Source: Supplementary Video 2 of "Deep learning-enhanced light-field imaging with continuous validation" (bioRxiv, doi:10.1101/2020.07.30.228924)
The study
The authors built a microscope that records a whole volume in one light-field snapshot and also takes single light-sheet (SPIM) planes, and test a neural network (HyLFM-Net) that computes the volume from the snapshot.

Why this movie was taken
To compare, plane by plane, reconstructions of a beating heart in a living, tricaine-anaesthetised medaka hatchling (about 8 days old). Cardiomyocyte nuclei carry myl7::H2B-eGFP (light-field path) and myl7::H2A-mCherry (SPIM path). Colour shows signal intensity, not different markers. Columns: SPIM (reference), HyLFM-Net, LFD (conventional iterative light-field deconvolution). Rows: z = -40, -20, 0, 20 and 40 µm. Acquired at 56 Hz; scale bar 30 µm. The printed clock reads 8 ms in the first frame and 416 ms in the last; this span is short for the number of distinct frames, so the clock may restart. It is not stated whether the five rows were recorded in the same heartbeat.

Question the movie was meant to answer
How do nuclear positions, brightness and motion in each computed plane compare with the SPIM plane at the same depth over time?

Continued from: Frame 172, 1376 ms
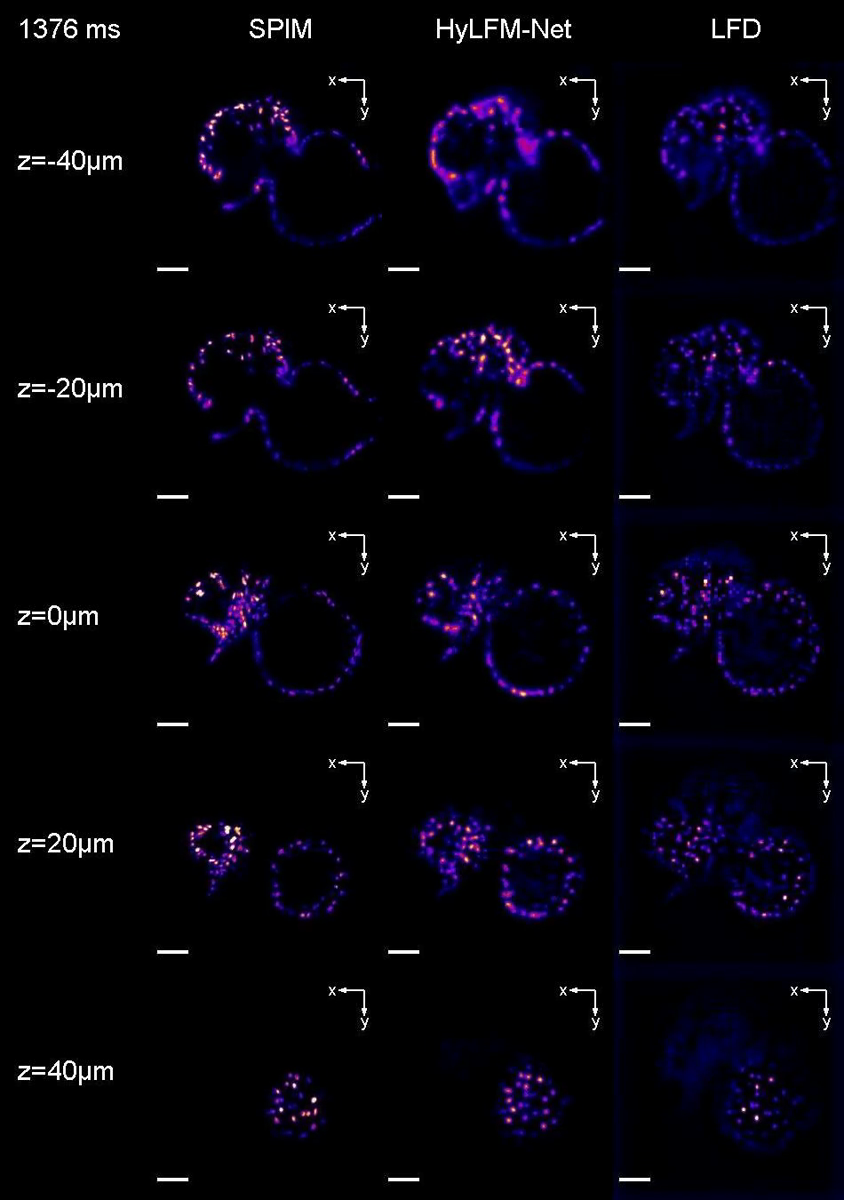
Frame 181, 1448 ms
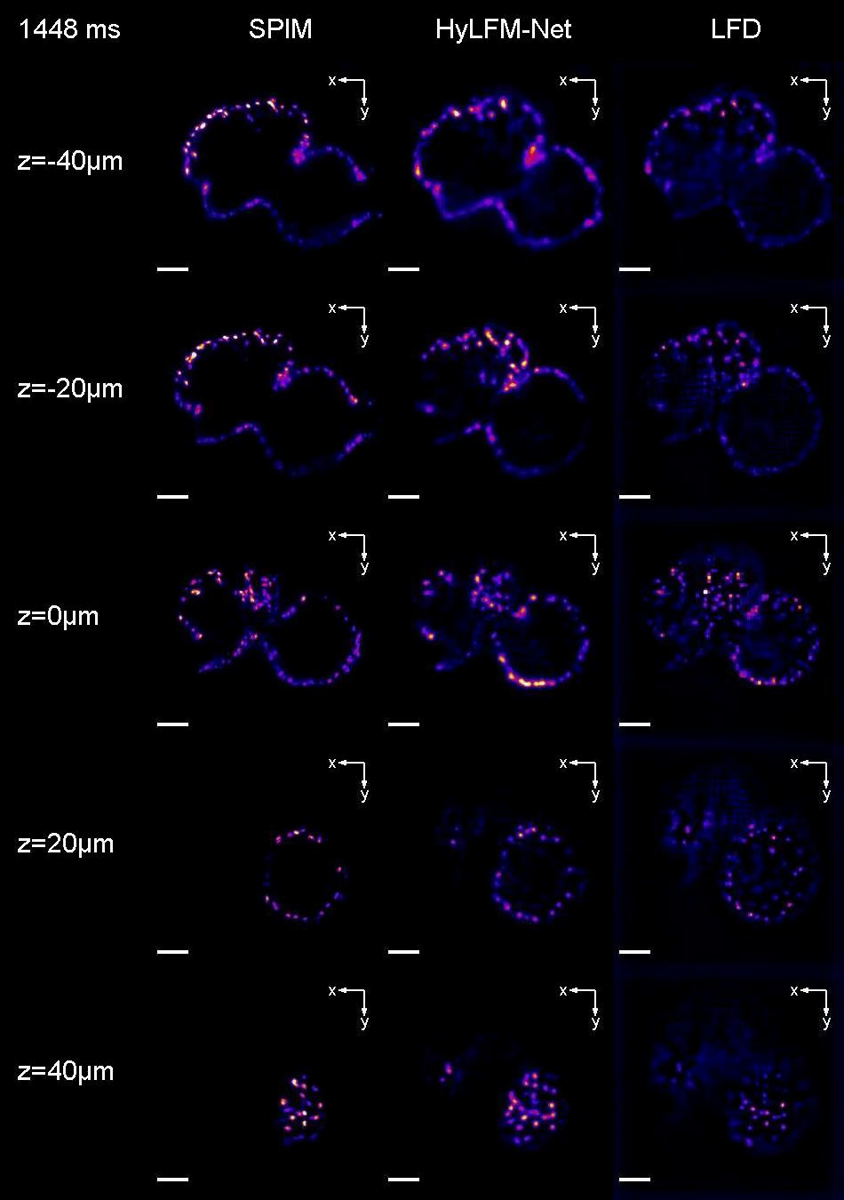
The atrium begins to contract from what is probably its venous inlet, pushing blood into a ventricle that has already been relaxing. At -40 and -20 µm, the ventricle stays drawn in through 1400 ms, then its wall swings outward by 1424 ms beside a still-full atrium. By 1448 ms, atrial nuclei bunch on both sides of the opening farthest from the canal and these walls move together, from about 42 to 24 µm apart at -40 µm, while the canal stands wide open onto a broad ventricle. This fits the inlet pacemaker known in fish hearts. The inlet stays open in these planes, so its narrowing could reduce backflow but not seal it without unlabelled valve tissue. The wall gap beside the tail closes by 1424 ms at -40 µm, but only by 1448 ms at -20 µm, so its closure spans relaxation and the atrial push.

At 0 µm, the atrium shrinks by 1424 ms as the ventricular lumen widens. At 20 µm, ventricular nuclei pack together by 1400 ms and nearly all leave by 1424 ms as the atrium refills.

HyLFM-Net follows these changes but seals the SPIM inlet opening at -40 µm, and its extra 40 µm nuclei return.

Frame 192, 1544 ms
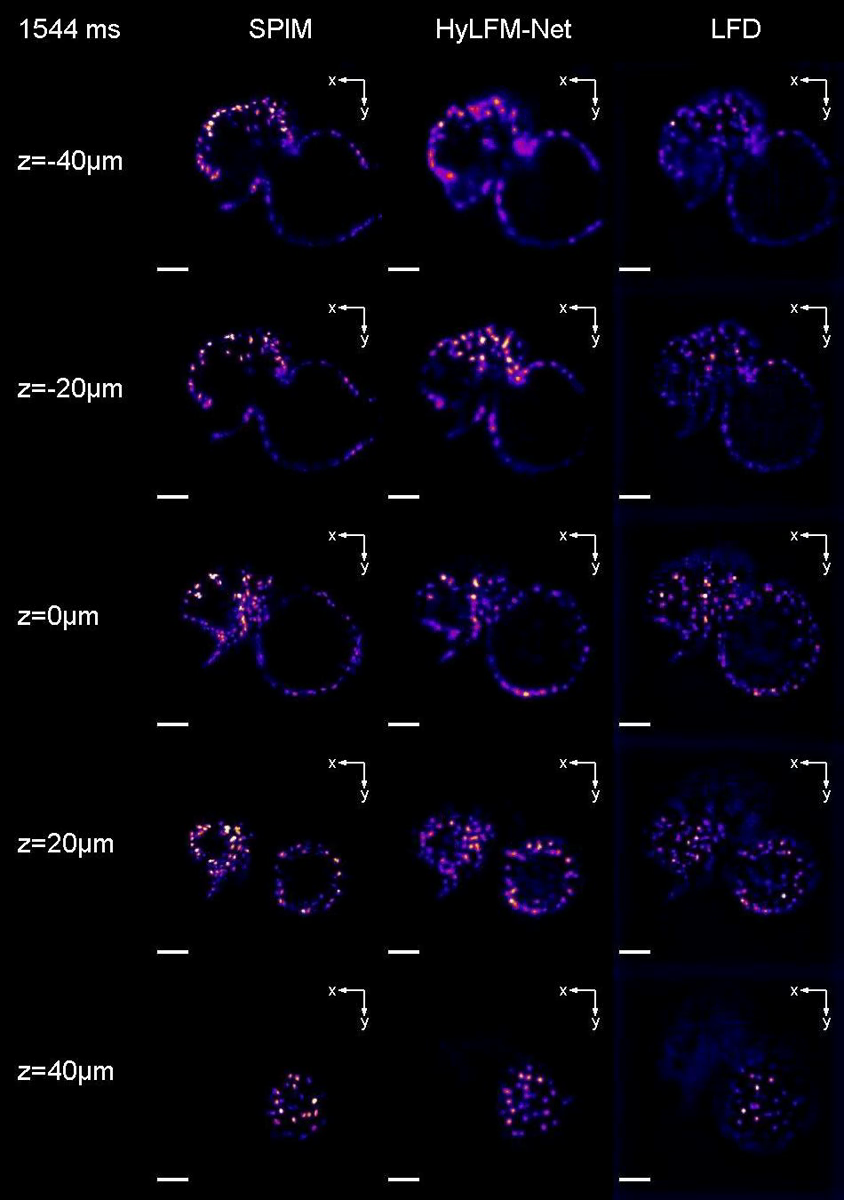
The atrial contraction sweeps from inlet to canal and then hands over to the ventricle. At -40 and -20 µm the atrium is flattest by 1472 ms, yet its inlet walls have already moved apart again, from about 24 to 42 µm at -40 µm, as expected if muscle there contracts and relaxes first. Any hindrance to backflow from the inlet muscle would therefore be brief.

By 1496 ms the nucleus-dense upper canal lip reaches into the opening; the ventricle is still broad at -20 µm but about half shortened at -40 µm. By 1520 ms it has drawn in, the canal has narrowed and the gap beside the tail has reopened; it then shrinks little more as the atrium stays full.

At 20 µm the ventricle enters by 1496 ms and becomes a ring with a lumen by 1544 ms, while the atrium narrows mainly in the last step, so relaxation again precedes the atrial push.

HyLFM-Net now captures the open inlet at -40 µm, but blurs the contracted ventricle; its extra 40 µm nuclei persist at 1472 ms and fade by 1496 ms.

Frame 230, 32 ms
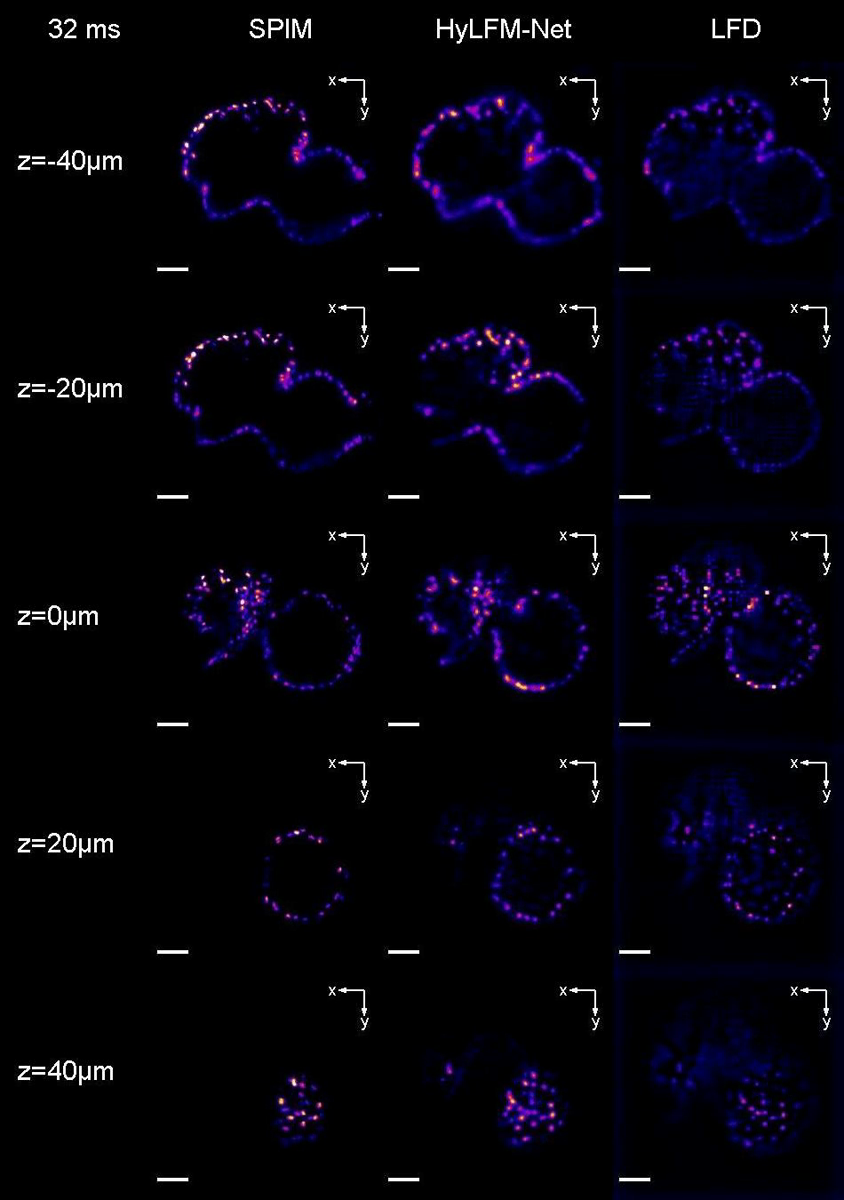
The heart passes from early filling into atrial contraction, now in finer time steps. The clock restarts at 0 ms and the same images return in the same order more slowly, so this is a slowed replay of the same recording and should not count as extra beats. Each 8 ms step would match one acquisition at 56 Hz, about 18 ms of real time.

At -40 and -20 µm, the ventricular wall spreads and the gap beside the tail narrows from 0 to 24 ms. The probable inlet is the first part of the atrium to act: its walls draw together and its nuclei gather by 16 ms, while the body of the atrium is only starting to shorten. By 32 ms that shortening is well advanced and the canal stands wider. Relaxation thus starts filling, and the atrial wave from inlet to canal overlaps its end.

At 0 µm the atrium is smallest at 0 to 8 ms; nuclei then bunch at the canal, and by 32 ms they crowd across the contracting ventricle as the atrium rounds up. At 20 µm the last ventricular nuclei leave.

HyLFM-Net keeps a few ventricular nuclei there, and one group reappears at 40 µm by 32 ms.

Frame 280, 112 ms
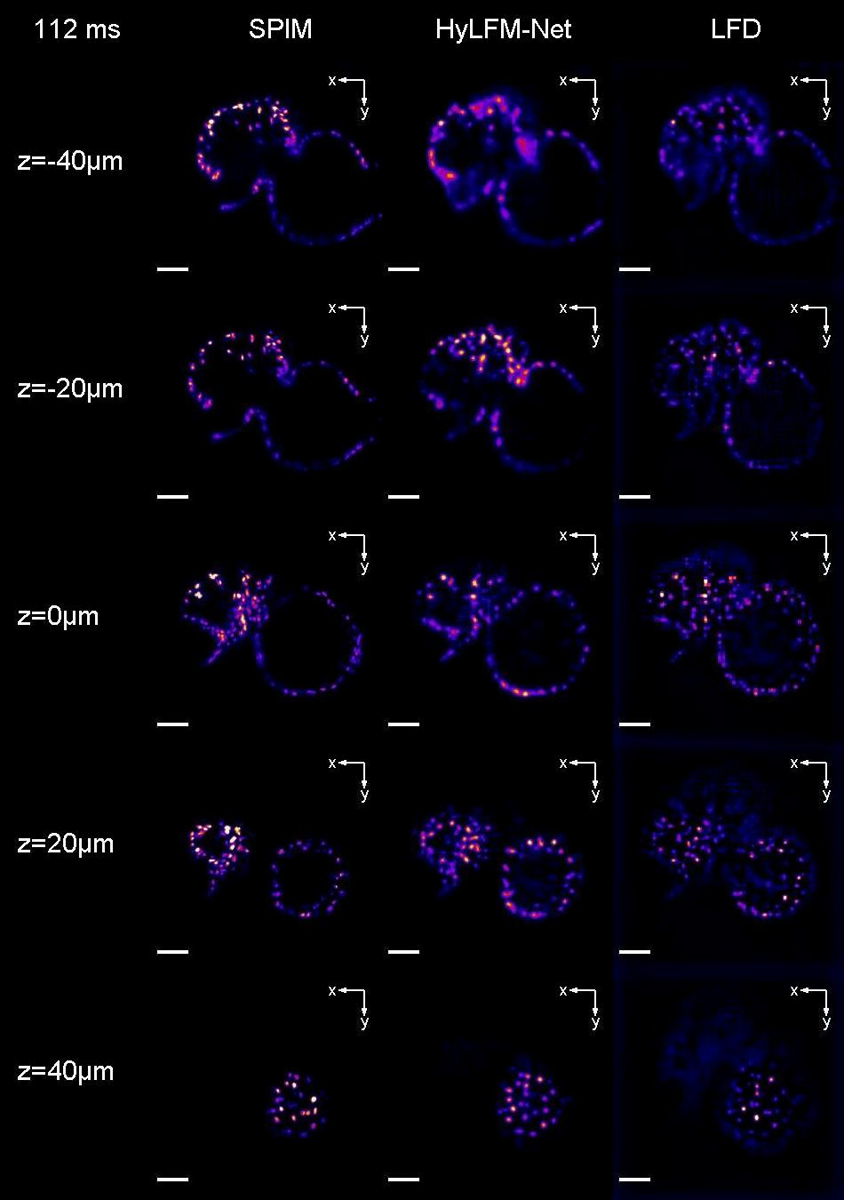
The atrial contraction hands over to the ventricle, and the slow replay separates canal from ventricular shortening. At -40 and -20 µm, the atrium is flattest at 40 to 48 ms and has regained much of its height by 64 ms. Nuclei of the upper canal lip stack up and extend into the opening by 56 to 64 ms; the lip first rides down with the atrial wall, then stays behind as that wall springs back, so part of its lengthening may be passive. Ventricular shortening becomes noticeable by 64 ms at -40 µm and 72 to 80 ms at -20 µm, and is fastest up to 96 ms, when the lower lip rises and the gap beside the tail opens. From the start of atrial shortening, the delay is roughly five or six acquisitions, about 100 ms real time, consistent with slow canal conduction; motion gives only an indirect measure of it.

At 0 µm, the ventricle stays packed until 80 ms, then reopens a lumen. At 20 µm, it appears by 56 to 64 ms and becomes a ring by 96 ms, before the atrium clearly narrows at 112 ms.

HyLFM-Net preserves this order, but blurs the contracting ventricle at -40 µm and crowds its lumen at 20 µm.

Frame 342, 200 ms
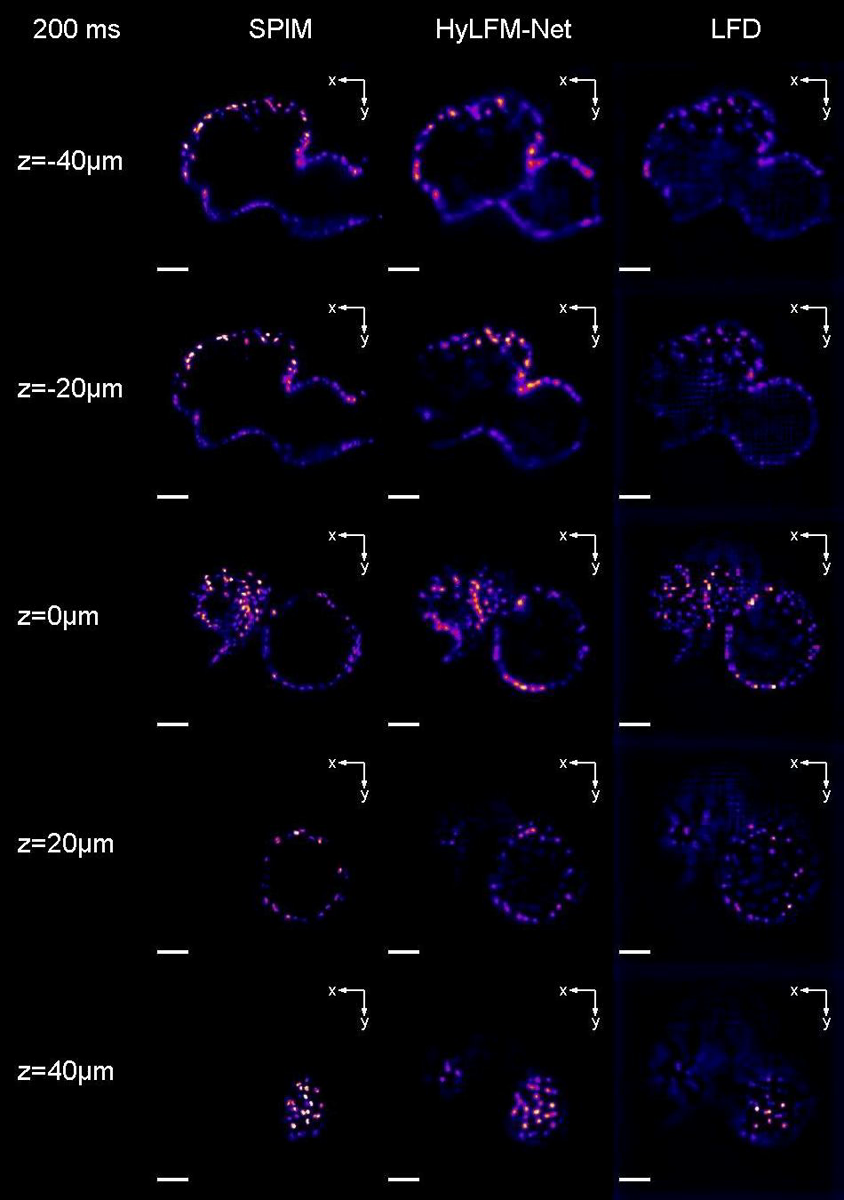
The ventricle completes its contraction, relaxes and refills, closing one beat in the slow replay. At -40 and -20 µm it stays drawn in through 128 ms, and its wall is already moving outward by 136 to 144 ms. It has regained about two thirds of its excursion by 160 ms, before the body of the atrium shortens from about 176 ms, although the probable inlet narrows from 152 to 184 ms. Between 184 and 200 ms the atrium flattens abruptly as the canal opens wide. Relaxation thus does most of the early expansion and the atrial push finishes it.

The gap beside the tail closes by about 168 ms at -40 µm and later at -20 µm, after which the tail forms continuous ventricular wall reaching the lower canal lip, so it is probably chamber wall. At 0 µm the gap behaves oppositely: it is wide at 152 ms with the ventricle full and closes as the chamber packs. An outflow opening carried through depth by each beat could explain both.

At 0 µm the atrium is small at 152 ms, and the ventricle is packed again by 200 ms. At 20 µm ventricular nuclei leave by 168 ms.

HyLFM-Net keeps this order, but at 200 ms it draws faint wall across the open canal at -40 µm and restores extra 40 µm nuclei.

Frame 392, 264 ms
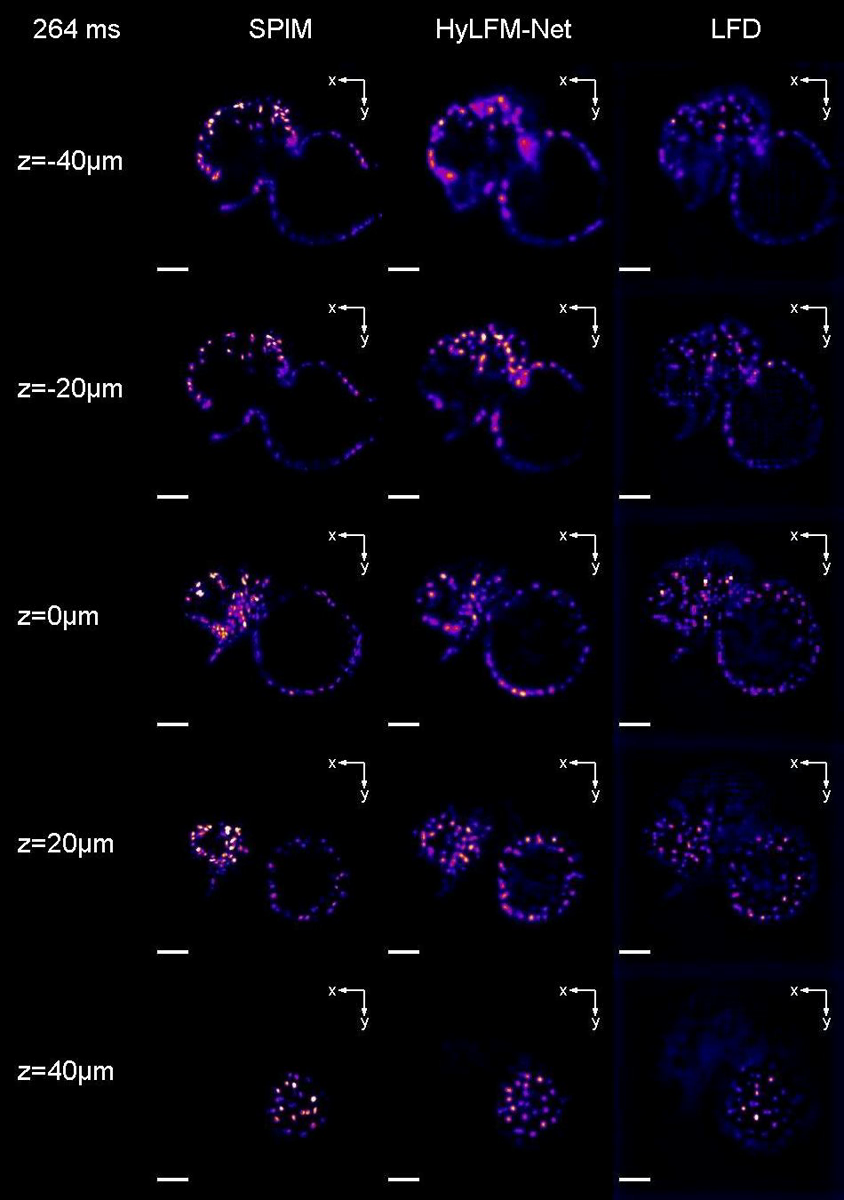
The second beat of the slow replay passes from atrial contraction to ventricular ejection. At -40 and -20 µm the atrium stays flat through 208 ms, then the upper canal lip lengthens into the opening by 224 ms beside a broad ventricle. The fastest shortening comes between 232 and 248 ms, when the ventricle draws in, the lower lip rises, the gap beside the tail opens and the atrium rounds up. These stages come 150 to 160 ms after their counterparts in the previous beat, or about 19 to 20 acquisitions, supporting roughly 170 beats per minute.

A few nuclei lie inside the upper ventricular wall and look more crowded as it shortens. They may belong to inner muscle ridges (trabeculae), though obliquely cut wall would look similar.

At 20 µm the relaxing ventricle appears by 224 ms and forms a ring by 248 ms; the atrium narrows clearly only by 264 ms.

HyLFM-Net preserves this order, but still bridges the gap at -40 µm and fills the contracting ventricle at -20 µm; its extra 40 µm nuclei are gone by 232 ms.

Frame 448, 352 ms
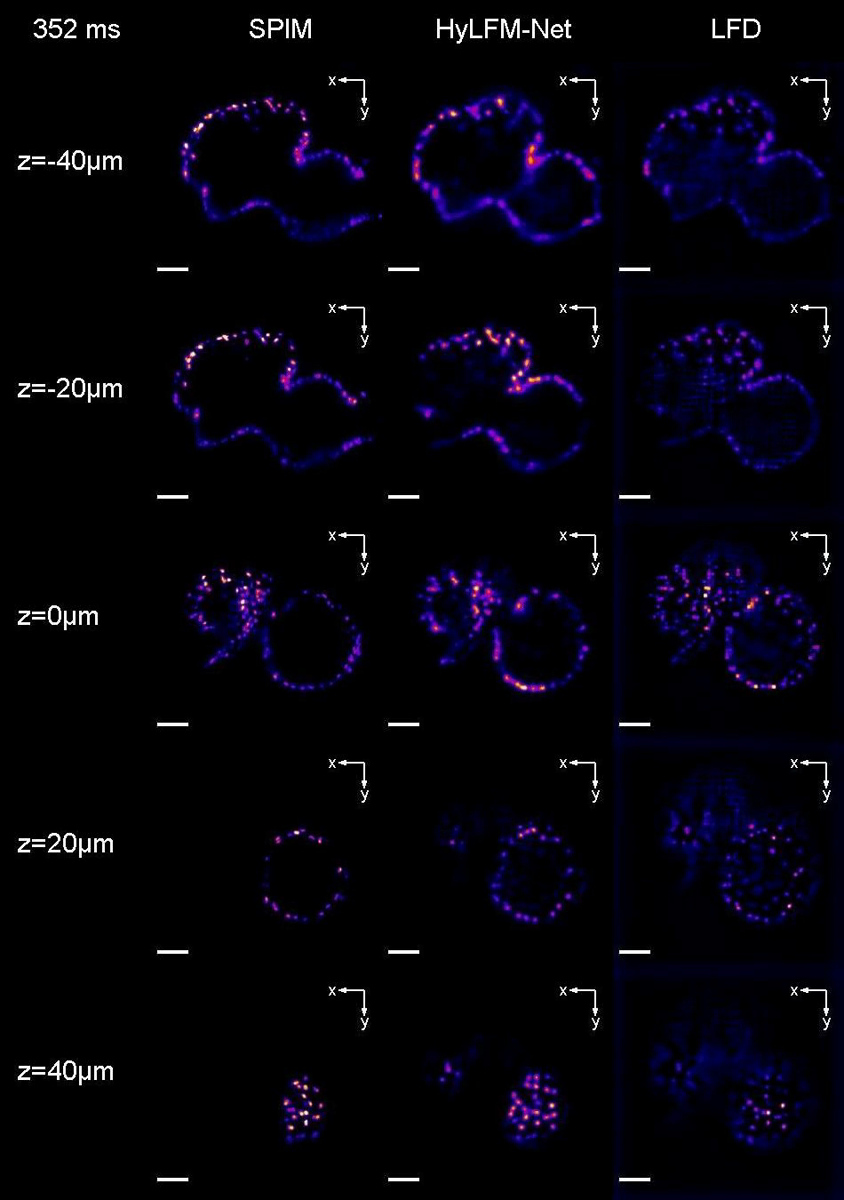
The second slow-replay beat runs from late ejection through relaxation into atrial contraction. At -40 and -20 µm, the ventricle stays drawn in through 288 ms, then its wall swings outward, mostly from 296 to 328 ms, beside a large atrium. The probable inlet begins narrowing at 312 ms, and the body of the atrium shortens sharply between 336 and 352 ms as nuclei gather there, about 160 ms after the same step in the previous beat, so the rhythm is steady.

Upper canal-lip nuclei remain in a compact clump through 336 ms while the ventricle expands, then spread into a thinner line by 352 ms. The canal muscle probably relaxes later than the ventricle, or is stretched out as the atrial wall descends and blood passes.

At 20 µm, the ventricular ring collapses into a tight patch by 296 ms and almost leaves the plane by 312 ms, as expected for rapid ejection; the atrium there widens. At 0 µm, the atrium is smallest around 312 to 320 ms and round by 352 ms.

HyLFM-Net retains a few ventricular nuclei at 20 µm, regains extras at 40 µm, and closes the inlet at -40 µm.

